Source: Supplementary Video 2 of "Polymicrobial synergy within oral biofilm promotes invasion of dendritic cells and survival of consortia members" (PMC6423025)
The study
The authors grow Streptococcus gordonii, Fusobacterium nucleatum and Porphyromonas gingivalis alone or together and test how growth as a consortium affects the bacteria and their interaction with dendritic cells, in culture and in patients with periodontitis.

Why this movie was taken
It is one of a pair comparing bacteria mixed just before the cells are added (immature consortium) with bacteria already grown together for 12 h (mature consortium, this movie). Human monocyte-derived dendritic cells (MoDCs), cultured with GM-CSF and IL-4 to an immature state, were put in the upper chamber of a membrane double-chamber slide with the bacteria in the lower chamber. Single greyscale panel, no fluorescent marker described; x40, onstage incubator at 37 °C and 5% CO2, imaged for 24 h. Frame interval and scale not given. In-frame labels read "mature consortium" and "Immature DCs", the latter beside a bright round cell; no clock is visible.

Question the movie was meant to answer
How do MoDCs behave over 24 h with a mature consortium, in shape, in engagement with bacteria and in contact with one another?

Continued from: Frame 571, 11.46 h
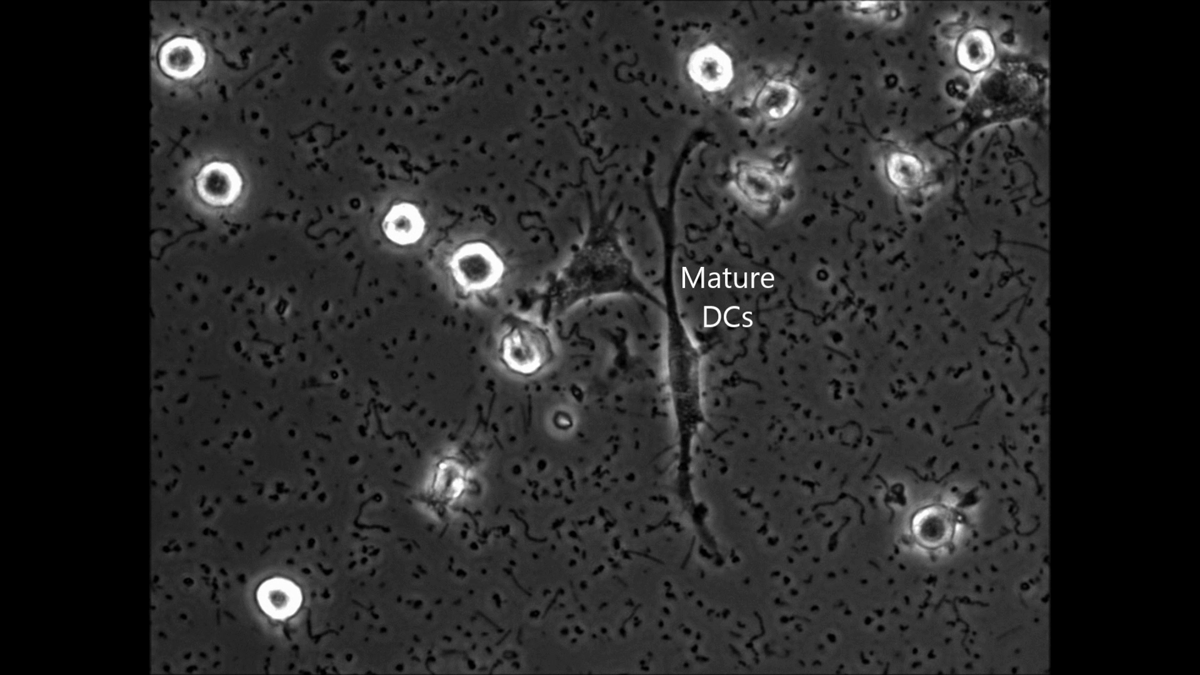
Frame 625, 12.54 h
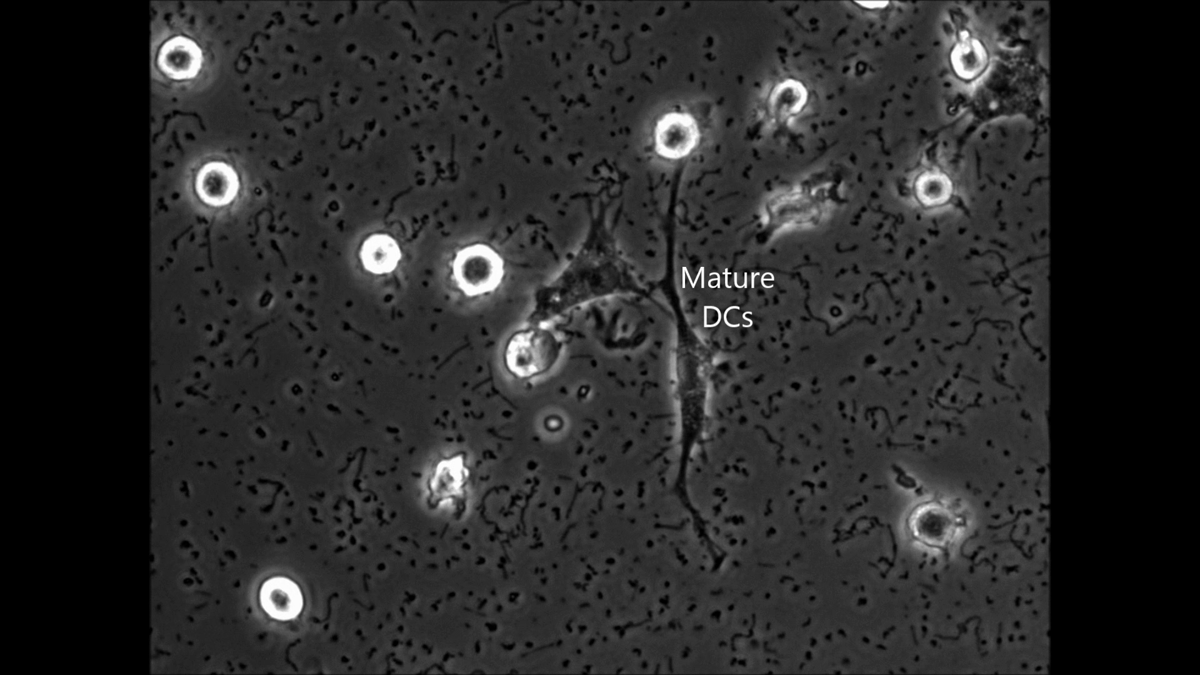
The first spread MoDC's upper end now meets a round cell, but by overlap rather than proven adhesion. Its second upper branch fades after 11.64 h and the curved main process straightens toward the round cell above, with a dark tip close beneath that cell by 12.00 h. Between 12.36 and 12.54 h the round cell abruptly shifts down over the end of the process, and faint dark material lies just beyond it. The process therefore probably runs on beneath the cell, and its apparent shortening need not mean pulling. The lower process thins and bends, perhaps as some adhesions release, and a flank ruffle grows, loops and shrinks.

The triangle stays in contact with the vacuolated cell, now for about 1.9 h, which strengthens adhesion; the outermost round cell drifts away, so that part of the chain does not hold. The irregular upper neighbour elongates, reorients and ruffles at both ends while moving away from the process, so it is motile but not stably spread. The dark structure under the triangle keeps reshaping, and uptake remains unproven.

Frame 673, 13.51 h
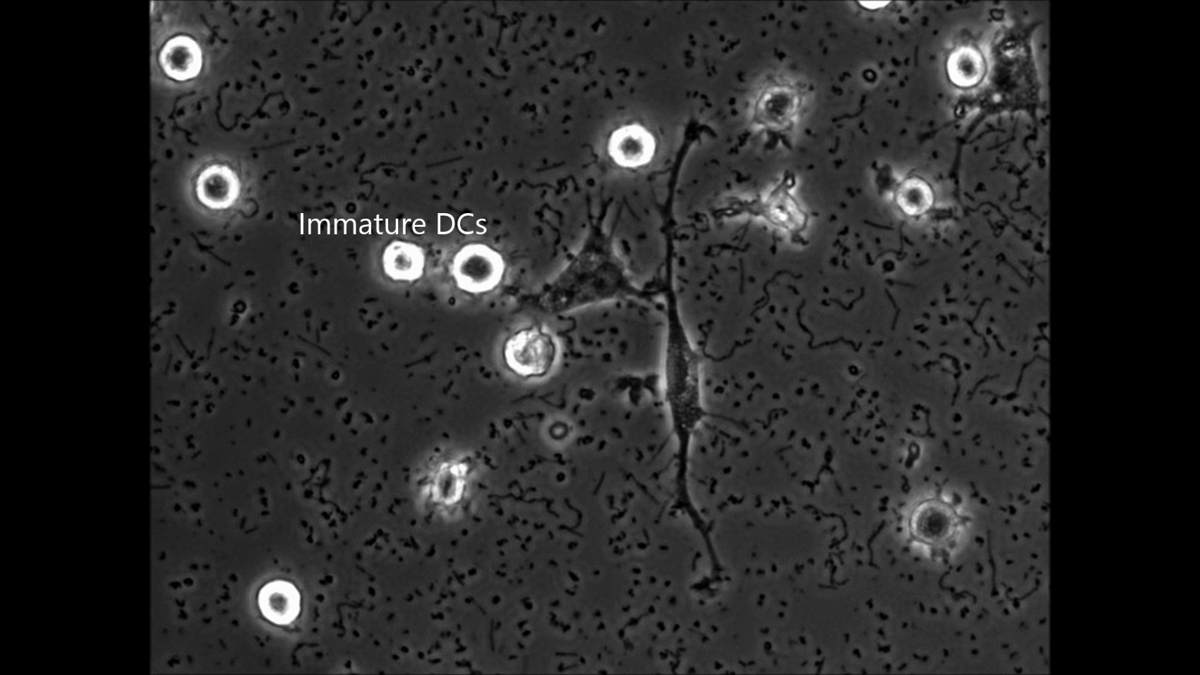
The first spread MoDC keeps its long axis and rebuilds its upper end as an exploratory tip. From 12.70 h its upper process is visible past the round cell, which drifts off to the side, and by 13.51 h it ends in a dark, forked tip. The round cell had only covered the tip. Fine spikes along the flank could be filopodia, retraction fibres or attached rod-like bacteria. The dark structure becomes a strip along the body by 12.86 h, then a branched knot at its flank, favouring ruffling membrane.

The triangle stays joined to this cell, but its free arm no longer clearly touches the vacuolated neighbour, so that contact was probably reversible.

The irregular neighbour rounds, re-elongates, then extends a looped arm toward the spread cell without proven contact. The round cell above it dims and ruffles from about 13.19 h, perhaps beginning to spread. The two round cells now labelled immature move closer without spreading.

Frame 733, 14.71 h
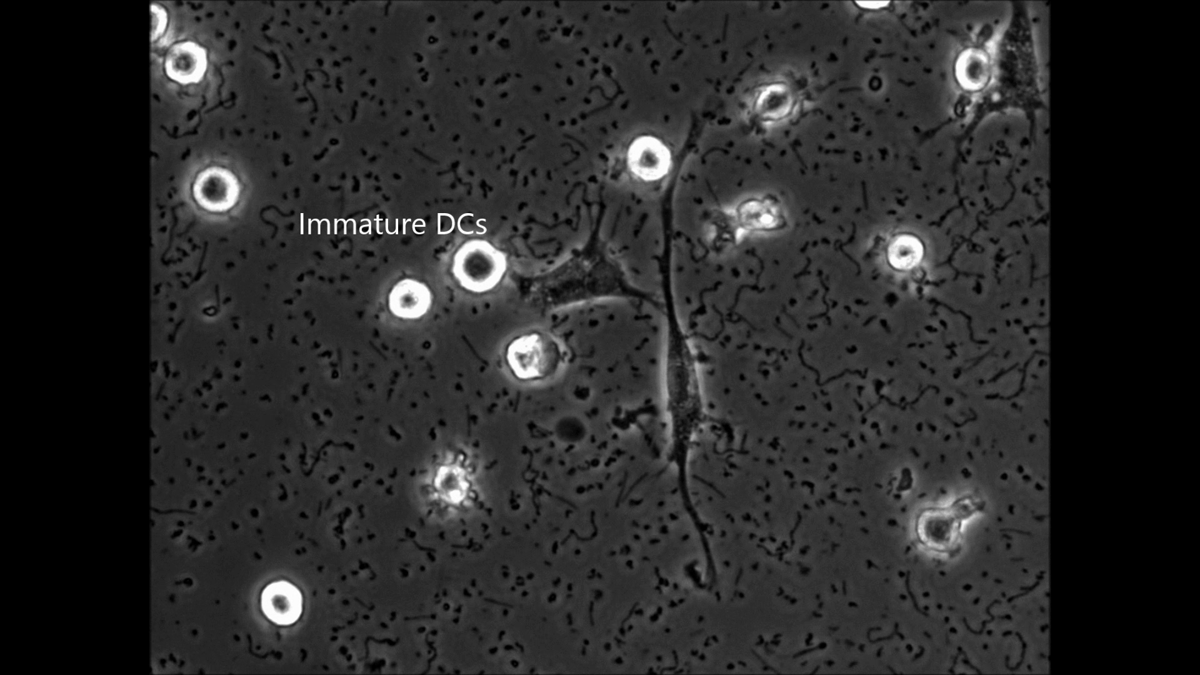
The joined MoDC pair stays spread but redistributes its adhesions. The triangle draws out sideways between its partner and the larger round cell labelled immature: its blunt end nears that cell by 14.71 h, while its junction with the first MoDC thins to a strand. That junction persists through brief ruffling at about 13.9 to 14.1 h, so it probably bears tension; contact with the round cell is unproven.

The first MoDC's upper fork becomes less distinct and its lower foot narrows, suggesting weaker protrusion at both ends. The dark structure beside its flank keeps changing between compact and strip-like shapes and stands clear of the body at about 14.3 h, which fits a motile, ruffling fragment better than attached bacteria.

The irregular neighbour withdraws its looped arm by 13.71 h and ruffles in new directions without spreading. The cell above regains a brighter rim, weakening my idea that it was starting to spread. The lower-right cell dims behind a ring of short radial spikes at 13.71 h, an early, incomplete attempt to spread. Another rounded cell farther out moves steadily while its projections come and go, probably amoeboid motility with little anchorage. The two labelled cells separate again, and the bacterial lawn shows no clear depletion.

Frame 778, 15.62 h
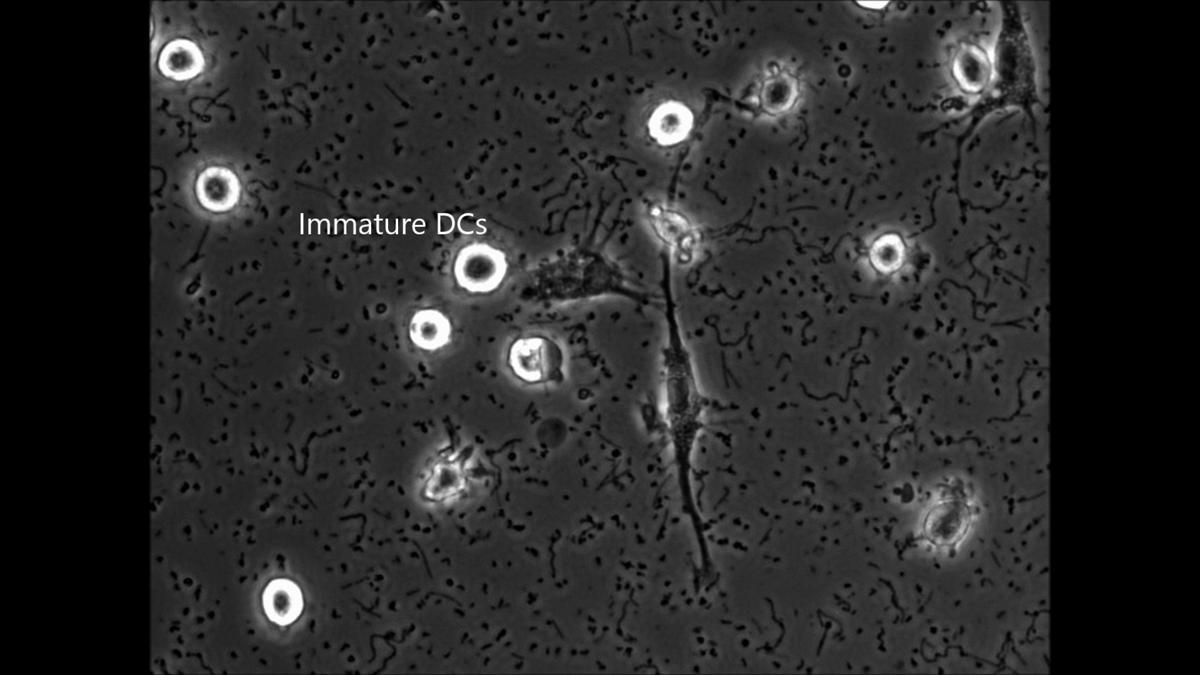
A motile MoDC now engages the first spread cell's upper process directly. The irregular neighbour pushes a dark arm toward the shaft by 14.87 h, and the arm lies across it from about 14.9 to 15.16 h. The arm is then drawn back or folded, and the body moves onto the shaft by 15.48 h, remaining there at 15.62 h. This order suggests actin-driven probing followed by body translocation, perhaps with adhesion to the shaft, though crawling over it would look the same. Farther up, a dark link reaches the ruffling cell above by 15.62 h; its origin is unclear.

The triangle's blunt end comes close to the large round cell, sends up a small loop at 15.16 h, then leaves a gap, so no lasting contact forms. Its junction with the first MoDC persists, while its margin becomes ragged and granular, perhaps as protrusion weakens.

The lower-right cell again dims and broadens. The dark fragment returns to the first MoDC's flank, still reshaping. At the upper right, the other spread cell narrows and turns, with its round companion still against its side and a thin branched process trailing from its base.

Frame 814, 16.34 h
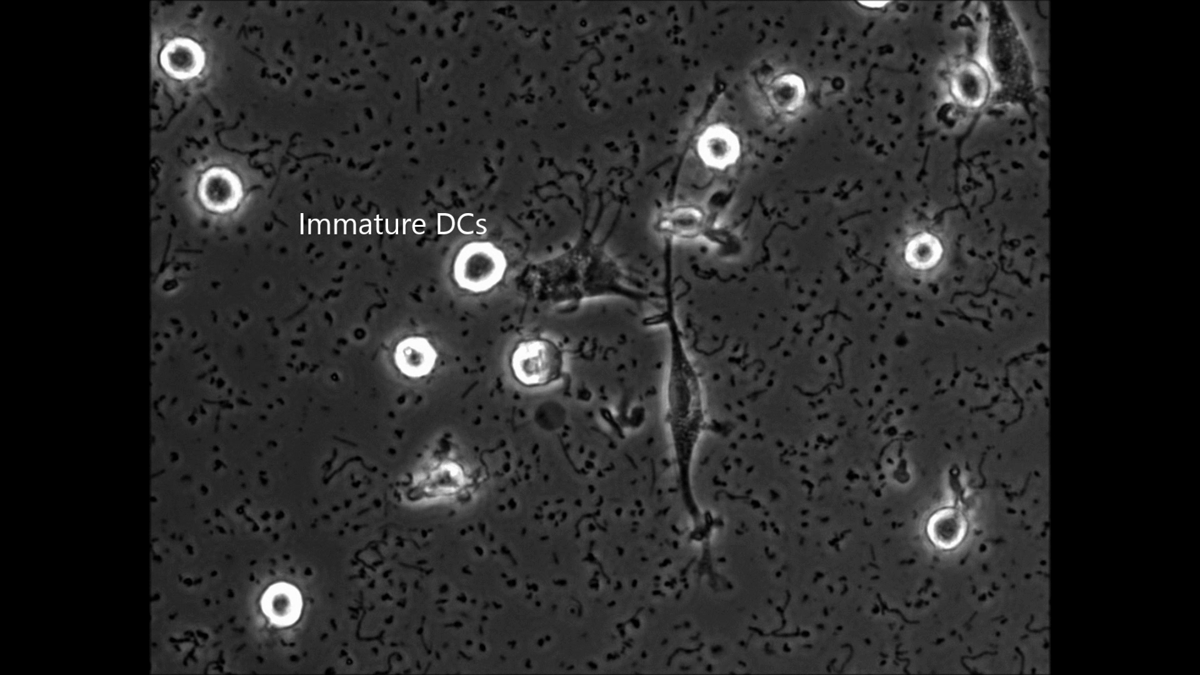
The irregular MoDC now holds its place on the first spread cell's shaft while its protrusive edge keeps switching. It ruffles away from the shaft at 15.74 to 15.86 h, pushes dark folds across it by 15.98 h, then sends two dark arms outward by 16.34 h. Nearly 0.9 h at one site makes adhesion more plausible, though the shaft does not visibly bend. The bright round cell above crosses the shaft between 15.86 and 15.98 h, so overlap alone does not trap cells.

The first MoDC's upper tip thickens toward the ruffling cell, then thins and separates by 16.22 h, so that link was probably its own transient tip. At its lower end a ruffled knot forms partway up the process from 15.9 h, and the part beyond it pales to a faint fan. The fan lies where the foot has stood since about 15 h, so cytoplasm is probably being drawn back from a foot that stays attached. The dark fragment at the flank loops out from the body, then lies clear of it at 16.34 h.

The lower-right cell rounds by 15.98 h, keeping one stalk, so its spreading was reversible. The triangle's junction persists.

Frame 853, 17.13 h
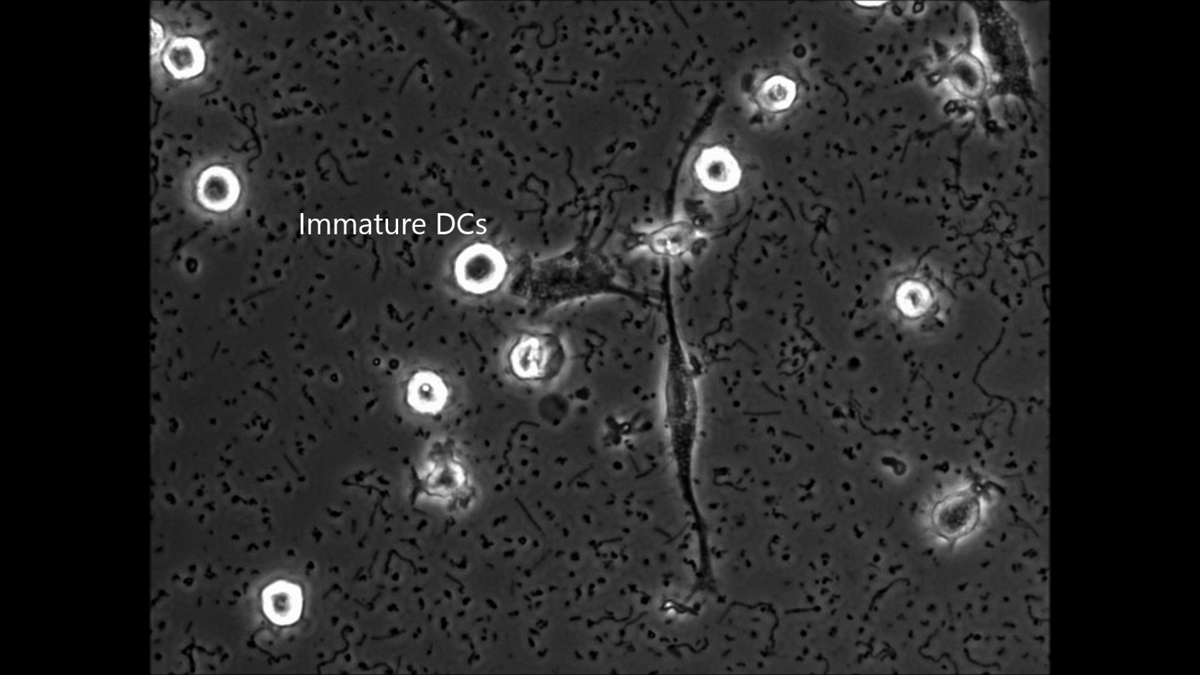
The first spread MoDC is re-extending its lower end. From 16.60 h the knotted shaft becomes a continuous process again, refilling the pale foot that it had left in place; it forks by 17.01 h about half a cell diameter beyond that foot, then ruffles by 17.13 h. The attached foot probably served as the anchor for renewed extension, perhaps as microtubules and cytoplasm flowed back into it. The upper process also thickens.

The irregular MoDC stays on the shaft, now for about 1.6 h, while switching its ruffles from side to side and pushing an arm toward the triangle by 17.13 h. Adhesion becomes more plausible, though no arm-to-triangle contact is shown. The triangle keeps its junction and nears the large round cell.

The lower-right cell dims and elongates from 16.72 h, then broadens with short peripheral spikes, so it is spreading again. The round neighbour of the upper-right cell also dims and ruffles. The detached dark material reshapes from image to image without rejoining the first MoDC, which favours a motile cell fragment over a bacterial aggregate.

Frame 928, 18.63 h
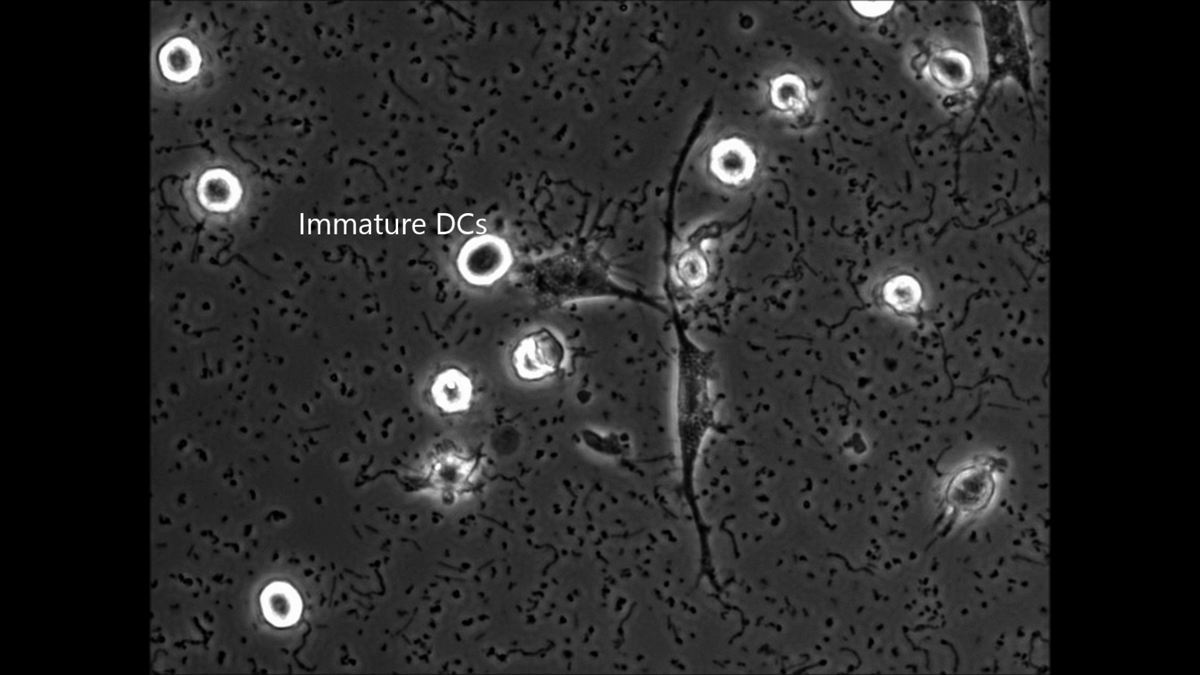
The first spread MoDC now widens its body while keeping both long ends anchored. From about 17.89 h its narrow spindle broadens into a granular lamella with changing folds on the free flank, probably Rac-driven protrusion between retained adhesions. Its lower process stays extended and finely forked.

The irregular MoDC keeps switching its ruffles across the shaft until 18.37 h, then crosses it and slides down beside the triangle's junction by 18.63 h, still lying close against the shaft. Over three hours the shaft shows no lasting bend, so crawling along it with weak adhesion is likelier than a stable junction.

The triangle keeps its junction and shows more fine spikes along its upper margin; filopodia, retraction fibres or attached filamentous bacteria are all possible. The lower-right cell trades a single stalk for several thin processes at its opposite end, still seeking a stable axis. The upper-right cell's round companion elongates and throws out a long loop at about 18.4 h, yet keeps its place against its spread partner. The detached dark material keeps reshaping without dispersing, which supports a motile cell fragment.

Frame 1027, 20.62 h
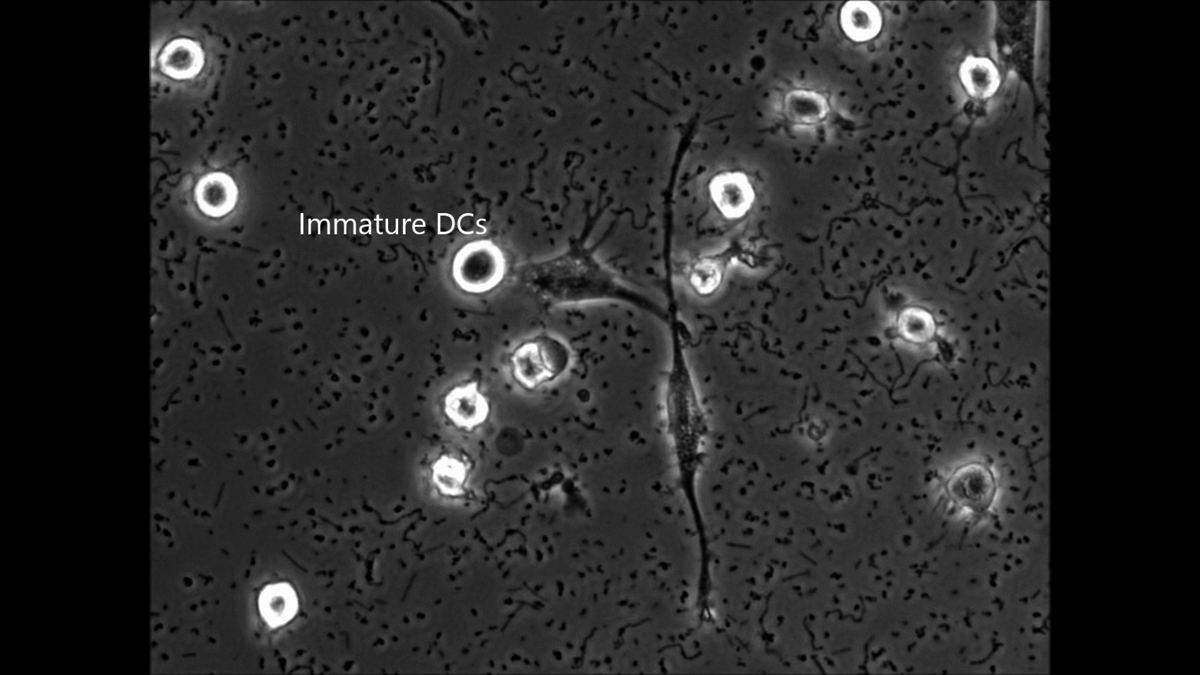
The first spread MoDC gives up its broad lamella but keeps its long axis, now about eleven round-cell diameters from tip to tip. Its free flank gathers into a dark folded knot at 18.97 to 19.30 h, which shrinks by 19.96 h and leaves a spindle. The lower process and its forked foot persist, so the widening was probably a transient ruffle between durable end adhesions. The triangle keeps its junction while its upper spikes resolve into a few thicker processes, favouring its own protrusions over attached filamentous bacteria.

The irregular MoDC stays with the shaft for most of this time: it stretches alongside by 19.30 h, overlaps it at 19.62 to 19.96 h, then moves off behind a branched arm by 20.62 h. Repeated return suggests weak, renewable adhesion or local crawling.

Elsewhere, the lower-left cell withdraws its arms and rounds by 20.30 h, the right-hand round cell ruffles on changing sides, and the lower-right cell becomes rounder with radial spikes. Shape change remains widespread, but stable polarity is rare. Uptake is still unproven, and the bacteria show no clear depletion.

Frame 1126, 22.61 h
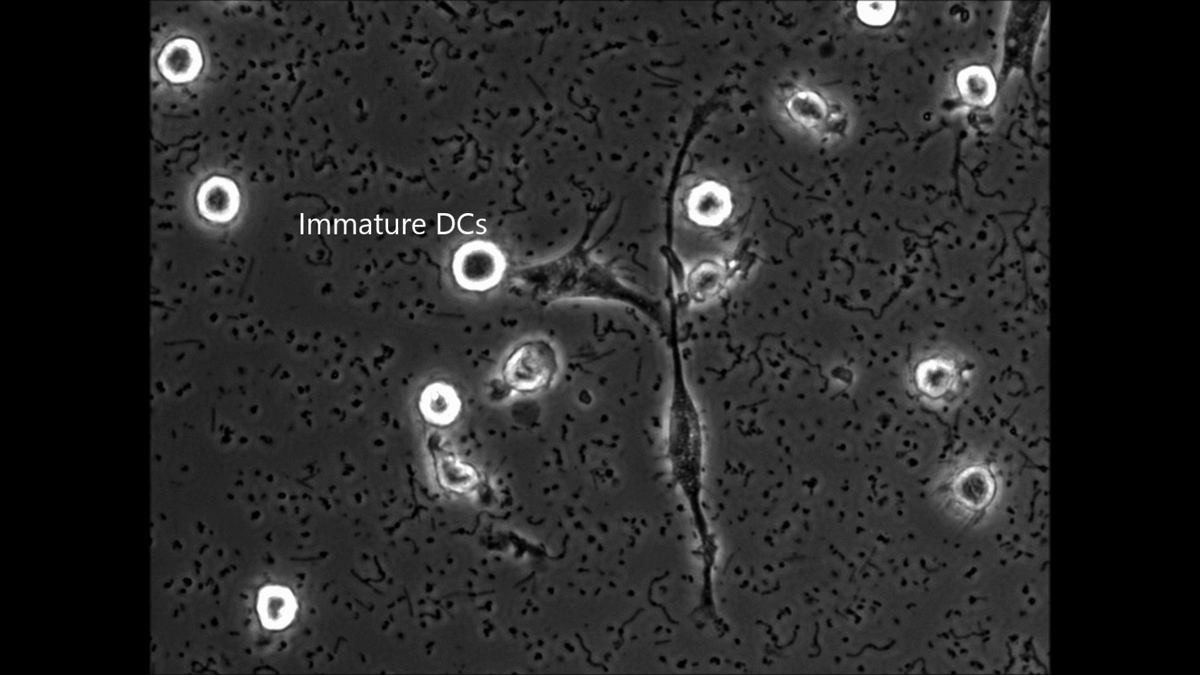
The irregular MoDC keeps working the first spread cell's shaft through short-lived arms, so its departure at 20.62 h was only another excursion. It sends an arm back to the shaft by 20.94 h, lies against it by 21.29 h, folds dark loops across it at 21.63 h, stretches away, then lays an arm alongside it by 22.61 h. Repeated actin-driven probing with weak adhesion fits best; no stable junction is shown.

The first MoDC holds its axis while remodelling its ends. Its lower foot fans out, short side spikes appear above it at 22.27 h and give way to a thickened region, and its upper tip bends. The triangle keeps its junction and narrows to a point close to the large round cell, without proven adhesion.

The vacuolated cell dims and ruffles late, perhaps starting to spread, and the right-hand cell migrates while its ruffles change sides. The detached dark material drifts and reshapes without breaking up, favouring a motile cell fragment. Uptake remains unproven, and the bacterial lawn shows no clear depletion.

